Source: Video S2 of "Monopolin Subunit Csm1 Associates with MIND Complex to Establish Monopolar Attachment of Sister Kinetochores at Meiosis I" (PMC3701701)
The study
The authors ask how monopolin, a protein complex needed for sister kinetochores to attach to the same spindle pole in meiosis I, relates to the kinetochore. They use gene deletion or depletion, truncated proteins, binding assays and microscopy in Saccharomyces cerevisiae.

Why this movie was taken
It is a live-cell check of results from fixed cells. The diploid cells express dsn1-Δ110, a form of the kinetochore protein Dsn1 lacking its first 110 residues; Video S1 is the matching movie with full-length DSN1. Green is Mam1-GFP, a meiosis-specific monopolin subunit; red is Mtw1-RFP, a kinetochore marker. CDC20 is under the CLB2 promoter, so cells arrest in metaphase I. Imaging began after 6 h in sporulation medium, in a microfluidic plate at 30°C, every 10 min for 2 h (13 frames), with 8 z-sections 0.5 µm apart. The related stills are maximum projections; the movie probably is too, but this is not stated. Single merged field of many cells, no printed clock. Scale bar 15 µm.

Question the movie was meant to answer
Where is the Mam1-GFP signal in these cells relative to the kinetochore marker, and does this change over time?

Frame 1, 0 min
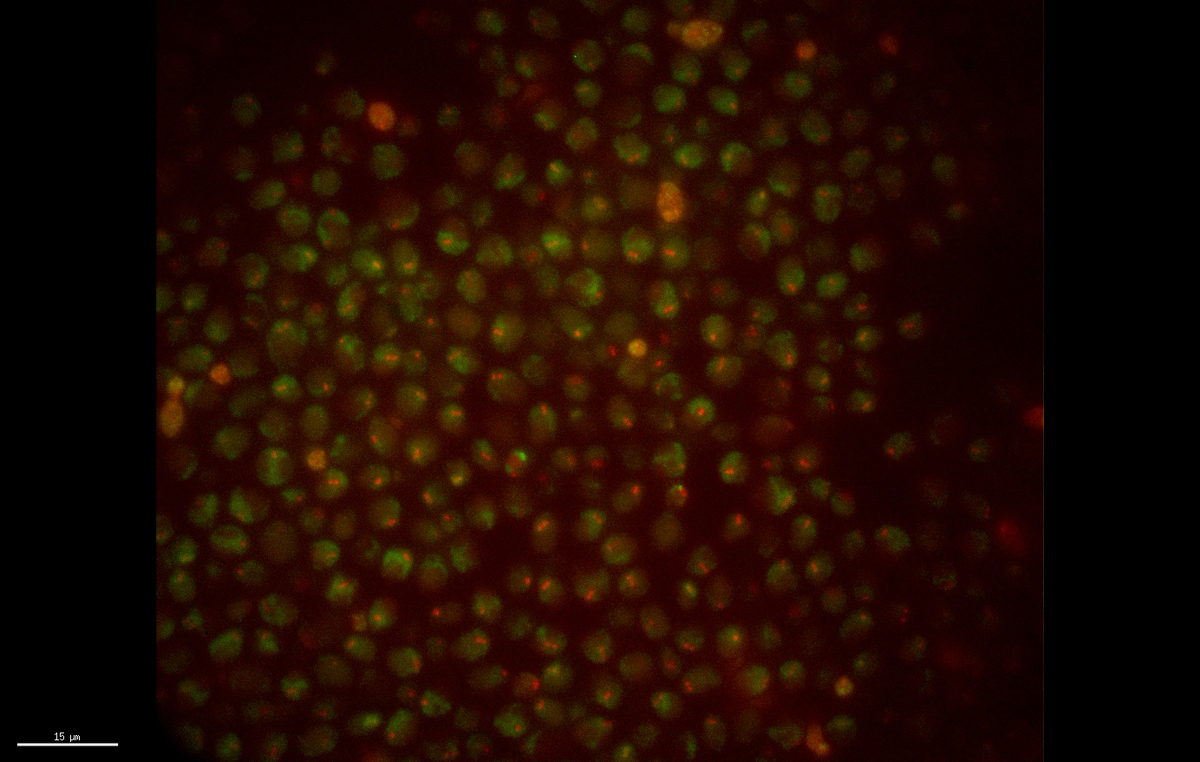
These diploid yeast are in meiosis I, when each pair of sister kinetochores must act as one unit so that homologs, not sisters, separate. Monopolin (Csm1, Lrs4, Mam1 and the kinase Hrr25) makes this possible, probably by crosslinking sister kinetochores. In other work Csm1 contacts kinetochore proteins including Dsn1, which sits in the same complex as Mtw1. These cells lack Dsn1's first 110 residues, so the experiment asks whether that tail holds Mam1 at the kinetochore. Cdc20 depletion prevents APC/C-Cdc20 from triggering anaphase I, giving a long window in which to look.

Many cells already carry Mtw1-RFP as two close spots or a short bar, around 1 µm long, as expected when clustered kinetochores are pulled toward opposite poles of a short metaphase I spindle. Others show one spot or none, so they may be earlier, viewed end-on or out of focus. The kinetochores therefore still assemble Mtw1 and cluster. Mam1-GFP has been made, but most is spread unevenly through the cells, with dimmer areas that are probably vacuoles. Few kinetochores show a matching Mam1 focus. Yellowish Mtw1 spots in some cells could be residual Mam1 or overlapping diffuse signal. The few cells bright in both channels are probably dead or autofluorescent.

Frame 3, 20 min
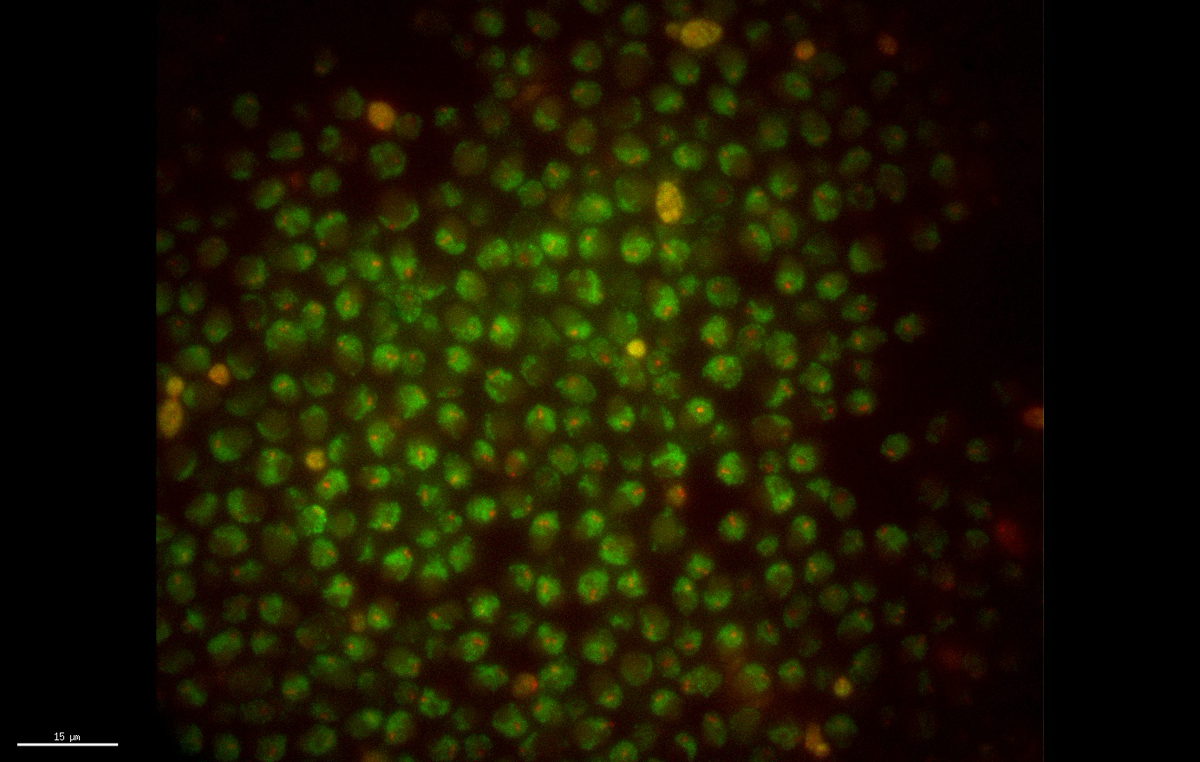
Mam1 still does not gather at the kinetochores, although the cells look much brighter in the GFP channel. Nearly all of this rise comes in the first 10 min, when typical cells brighten about 1.9-fold. The probably dead cells (about 1.6-fold) and the haze between cells rise too, so much of it is probably an imaging or focus change, and continued Mam1 synthesis is only possible.

The Mtw1 spots gain no matching Mam1 foci. The weak GFP maxima that overlapped Mtw1 in about a quarter of the brighter cells at 0 min are instead rarer, under a tenth; a little residual Mam1 may have been released, or the same imaging change may hide it. In many cells the brighter region surrounds Mtw1, which could be nuclear or cytoplasm beside the vacuole. All this fits weakened docking without the Dsn1 tail. Paired Mtw1 spots stay about 0.9 µm apart, as expected on short spindles with Cdc20 depleted.

One cell behaves differently: dim at 0 min, it brightens almost fourfold by 10 min and forms a clumped, bright GFP-channel crescent by 20 min, partly overlapping Mtw1. This is probably an individual stress response.

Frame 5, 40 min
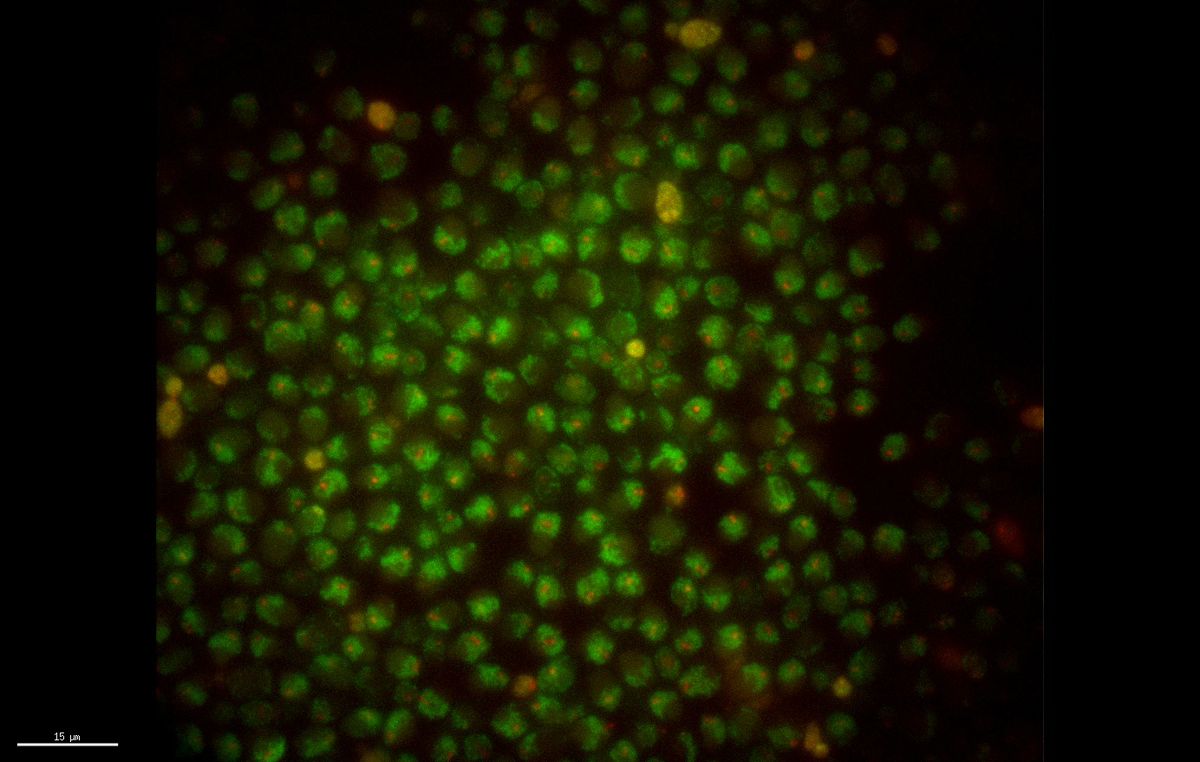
Most cells hold steady in this interval: Mam1 stays plentiful but dispersed, and the kinetochores stay clustered on what appear to be short metaphase I spindles. Many Mtw1 pairs and bars tilt or shift while keeping a spacing near 0.9 µm, probably as short spindles pivot in the nucleus, though tilt through the focal depth would look similar. None separates widely, so nothing suggests anaphase I.

This persistence helps with two alternatives. Slow loading should have produced some Mam1 foci by now, yet the Mtw1 spots gain no consistent Mam1 partner. In other work Mam1 is expressed from pachytene to metaphase I (PMC6806570), so it should still be available in these arrested cells, and normal release at anaphase is an unlikely explanation. Poor docking without the Dsn1 tail remains the better fit. The overall GFP-channel signal is now flat. The reddish haze fades faster than the Mtw1 spots, which suggests background bleaching rather than kinetochore loss.

A few cells flare instead. The clumped cell from 20 min fades by 40 min but keeps a compact spot in both channels. Another brightens to a clumped rim at 30 min and has lost most of it by 40 min while keeping Mtw1, and a third brightens abruptly at 40 min. These flares are brief and not centred on kinetochores, so they are probably individual stress or damage.

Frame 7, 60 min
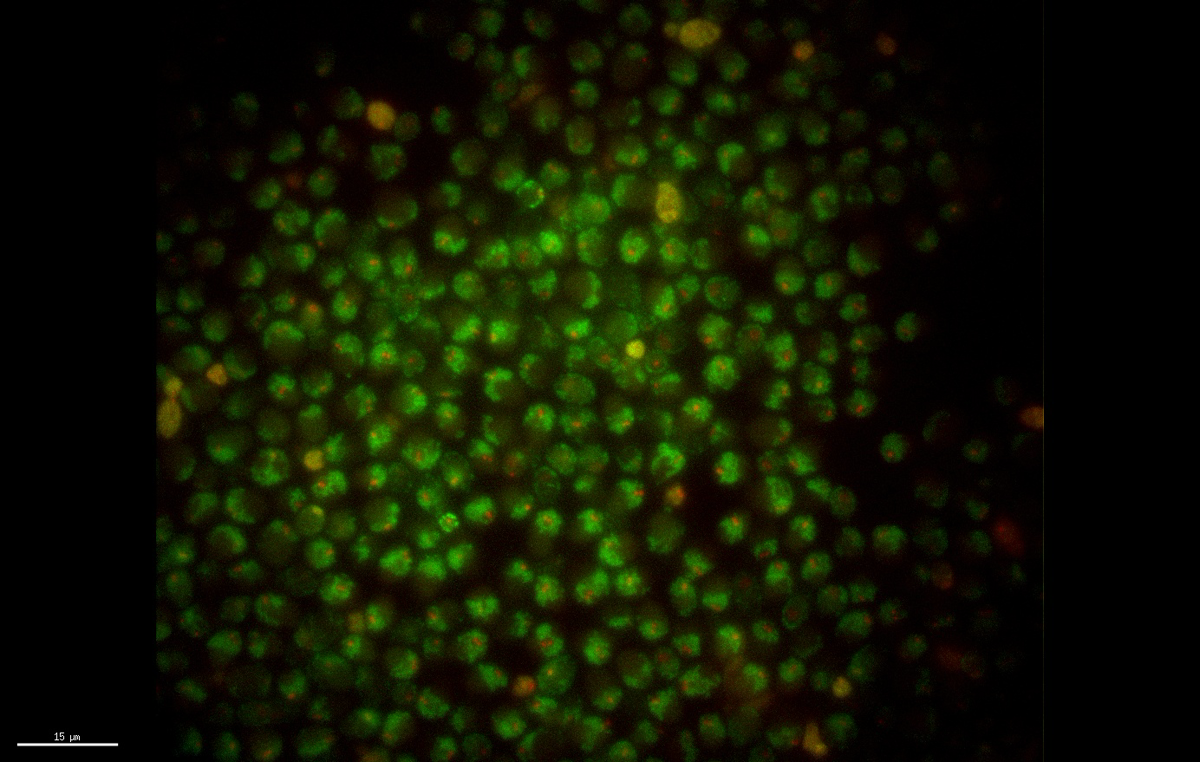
Almost all of the cells remain in the same state: Mam1 is dispersed, and the kinetochores stay clustered as close Mtw1 pairs or bars that pivot without separating. After an hour of imaging, Mtw1 still recruits no consistent Mam1 partner, so slow loading becomes less likely and the metaphase I arrest appears to hold.

Two more cells now flare, while the one that flared at 40 min has already dimmed by 50 min. Between 50 and 60 min, each abruptly gains a ring of bright GFP-channel puncta near its edge, having been dim and fairly even before. One shrinks in the same step, from about 3.6 to 3 µm across, so loss of water may concentrate its contents. Its puncta surround a central Mtw1 spot; in the other, some overlap Mtw1 but most lie elsewhere around the edge, so this is not delayed loading of Mam1 onto kinetochores. It is probably a stress or early death response, with Mam1-GFP aggregating or mitochondria fragmenting and autofluorescing.

That possibility also tempers the earlier reading of the diffuse signal. Its granular crescents beside the vacuole look largely cytoplasmic, and some may be autofluorescence rather than Mam1; an untagged strain would tell.

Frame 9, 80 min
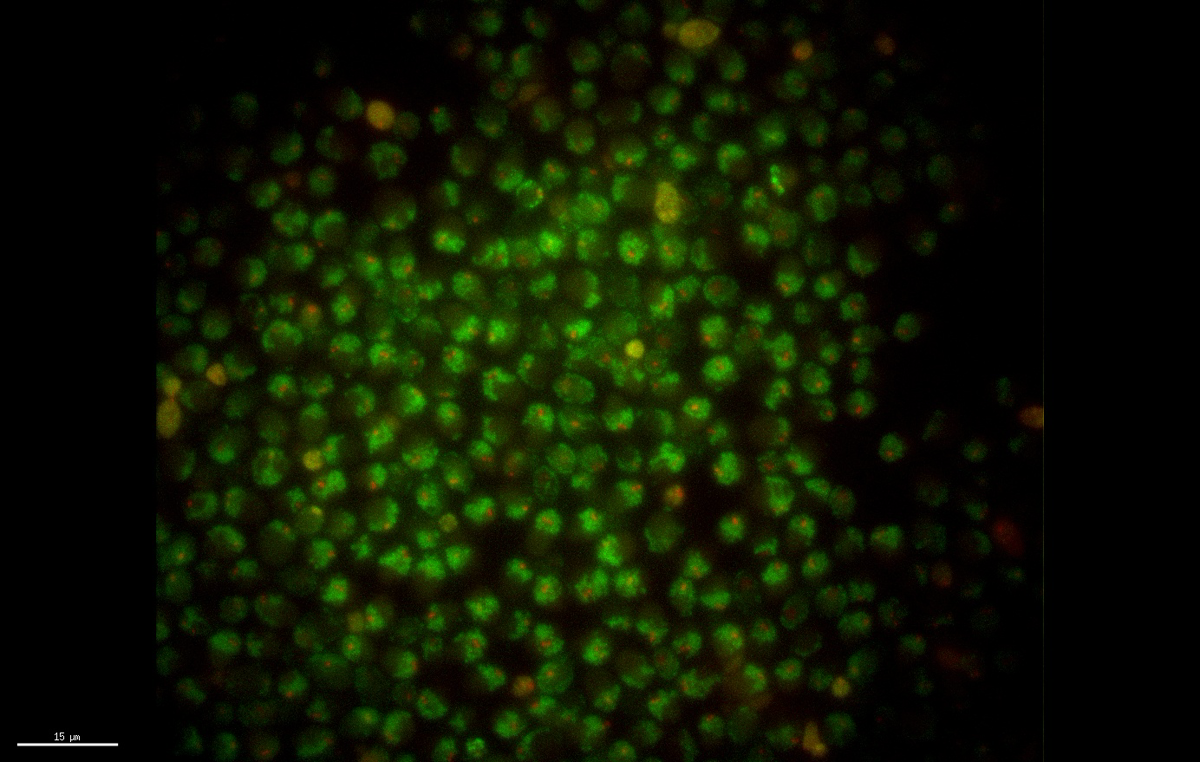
Most of the cells stay in the arrested state: Mam1 is plentiful but dispersed, and the Mtw1 pairs and bars remain closely spaced without gaining consistent Mam1 foci or separating toward anaphase. A few Mtw1 spots still look yellowish, so weak residual Mam1 binding cannot be excluded.

The informative change is in the flaring cells. The ringed cell that shrank loses most of its puncta by 70 min, still with a faint Mtw1 spot, and by 80 min is small and evenly dim in both channels with no distinct Mtw1, much like a fainter version of the probably dead cells. The other ringed cell keeps its puncta. Another cell shrinks by roughly a quarter in diameter between 60 and 70 min, fills with bright GFP-channel clumps and by 80 min shows no clear Mtw1 spot. One more contracts and brightens at 80 min, its crescent beside the vacuole turning into bright clumps along the Mtw1 pair.

Shrinkage, clumping and then an even glow favour death over a reversible stress response in the first cell: it probably lost water, then its membranes failed and proteins leaked or were degraded. These events are rare and unsynchronized, so they say little about Mam1 docking in the arrested population.

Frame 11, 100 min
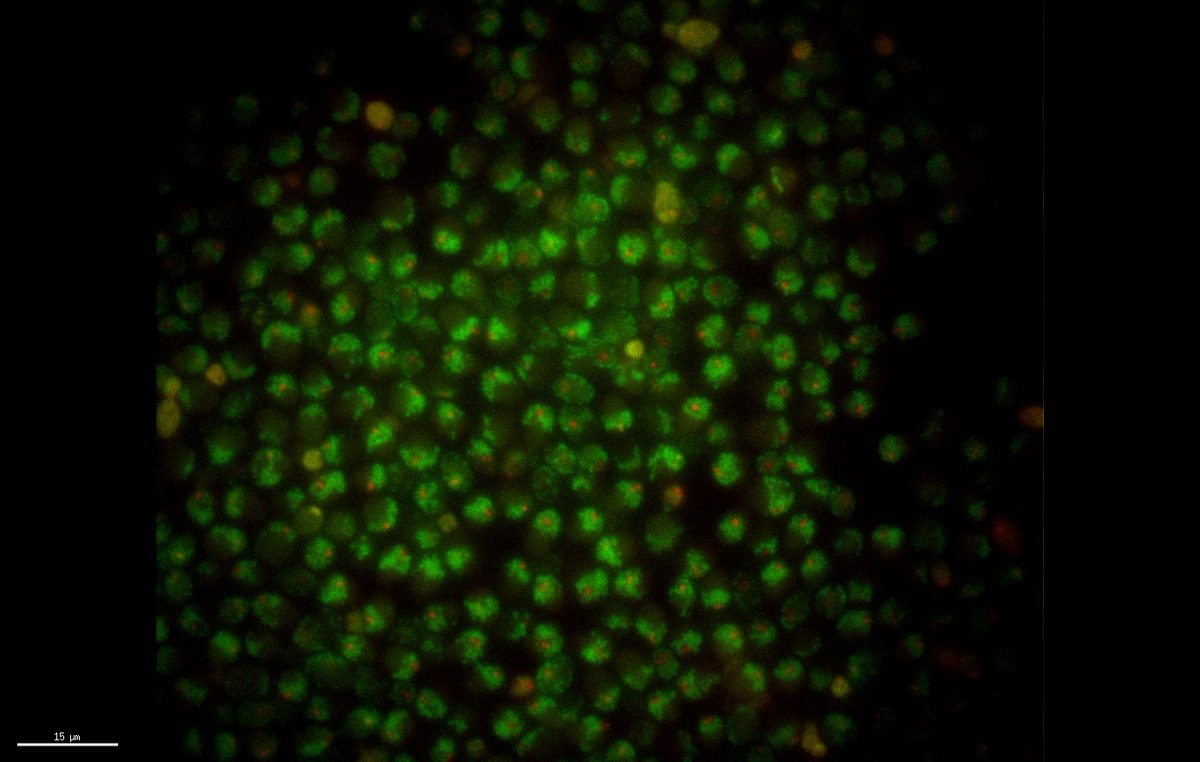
The arrested cells still keep Mam1 dispersed and their kinetochores clustered. Closely spaced Mtw1 pairs and bars keep pivoting without wide separation, and most gain no distinct Mam1 focus. The few yellowish Mtw1 spots have not become more common, so a small bound pool remains possible but is not visibly growing. Mam1's broad distribution is also unchanged, which fits a lasting docking defect rather than a passing stage.

The flaring cells change most. The remaining ringed cell's GFP-channel puncta dim by 90 min and are almost gone by 100 min, yet it retains a compact, bright spot in the Mtw1 channel. The cell that shrank and filled with clumps at 70 min fades by 90 min to a small, nearly even glow without an Mtw1 spot, following the same course as the first cell and so strengthening the case for death in both. The cell that clumped at 80 min is already dimming by 90 min but keeps its crescent and nearby Mtw1 signal at 100 min.

The puncta are therefore transient, and because neighbours barely dim, bleaching alone does not explain their loss; their contents probably disperse, leak or are degraded. The cells that keep Mtw1 could be recovering or declining more slowly.

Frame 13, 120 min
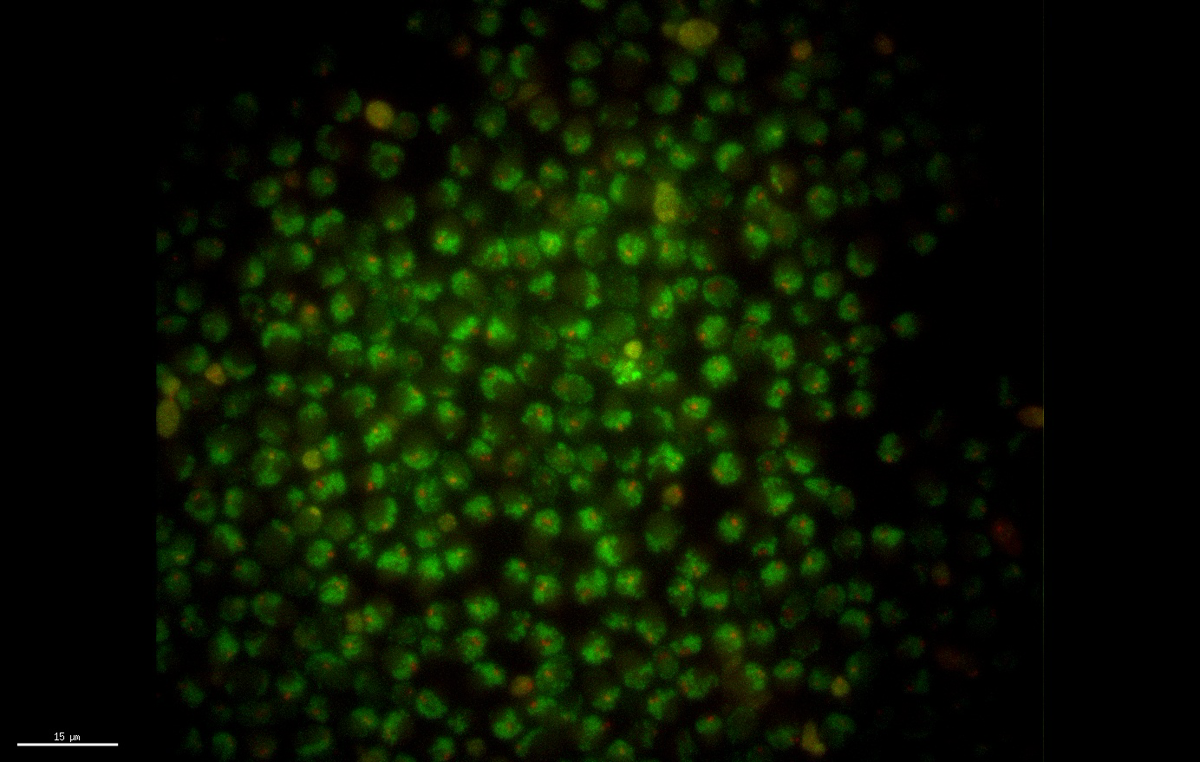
The arrested cells end the two hours as they began, with Mam1 plentiful but dispersed and Mtw1 in close pairs or bars that shift without separating. They have now spent about 8 h in sporulation medium, yet most kinetochores have gained no distinct Mam1 focus, and the few yellowish Mtw1 spots are no more common. Neither slow loading nor release at anaphase fits well. A lasting loss of docking without Dsn1's first 110 residues remains the best explanation, although the diffuse signal could hide weak binding, and the claim needs the full-length Dsn1 movie for comparison.

One more cell enters the punctate state, beside a small, probably dead cell. It is dim and granular at 100 min, brightens by 110 min and holds intense GFP-channel clumps by 120 min, with no clear Mtw1 spot among them. The clumps fill much of its body, so this is probably aggregation or mitochondrial damage rather than kinetochore loading. Its outcome lies beyond the movie.

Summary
In meiosis I, monopolin makes paired sister kinetochores act as one unit, and the experiment asks whether Dsn1's first 110 residues hold it at kinetochores. At 0 min many cells already show clustered Mtw1 as close pairs or short bars, consistent with short metaphase I spindles, so the truncated Dsn1 still allows kinetochores to assemble and cluster. Mam1-GFP is present but spread unevenly. The GFP-channel signal nearly doubles in the first 10 min and is flat by 20 min; dead cells and background rise with it, so much of this is probably an imaging change rather than new Mam1. Through 120 min the Mtw1 pairs shift and pivot at about 0.9 µm but never separate widely, as expected with Cdc20 depleted, and most gain no distinct Mam1 focus. A few cells depart from this state, one after another: GFP-channel flares begin in single cells at about 10, 20–30 and 40 min, in two cells at 60 min, and in single cells at 70, 80 and 110 min. Most fade within tens of minutes, and two of these cells shrink and end as dim, even remnants.

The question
Mam1-GFP is mostly dispersed in the cell bodies, often around Mtw1 or beside the vacuole, and is not concentrated at Mtw1. Weak GFP maxima overlap Mtw1 in about a quarter of the brighter cells at 0 min, then in roughly a tenth or fewer from 10 to 120 min; the imaging change after the first frame may contribute to this drop. Nothing suggests Mam1 loads later. In the matching full-length DSN1 movie, many kinetochores carry a clear Mam1 focus or bar that persists; the same measure there gives about 30–80% of Mtw1 spots in the brighter cells, although few cells could be scored. The contrast supports loss of docking without Dsn1's tail, as does other work placing the Csm1-binding region in Dsn1 residues 72–110 (PMC6823300). Persistent absence in arrested cells argues against slow loading or anaphase release, but weak binding could still hide in the diffuse signal.

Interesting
1. A few cells abruptly brighten or form GFP-channel puncta that later fade, some shrinking in the same 10 min step. Loss of water, Mam1 aggregation or fragmented mitochondria could contribute, and the two that shrink to even remnants have probably died. I am confident of the event but not its cause. Mitochondrial and viability dyes, with an untagged strain, would distinguish these.

2. The diffuse GFP-channel signal forms granular crescents, probably beside vacuoles. Unbound Mam1 might build up in cytoplasm, or autofluorescence might contribute. My confidence is low without nuclear or vacuolar markers; adding both, plus an untagged strain, would test this.

3. Mtw1 pairs keep similar spacing for two hours despite little detectable kinetochore Mam1. Tension on short spindles probably persists, but total Mtw1 cannot show whether homologs or sisters are bioriented: either would give two clusters. I am fairly sure of the spacing and unsure of the attachment. GFP marking one homolog's centromere, with a spindle-pole marker, would show whether sisters split.

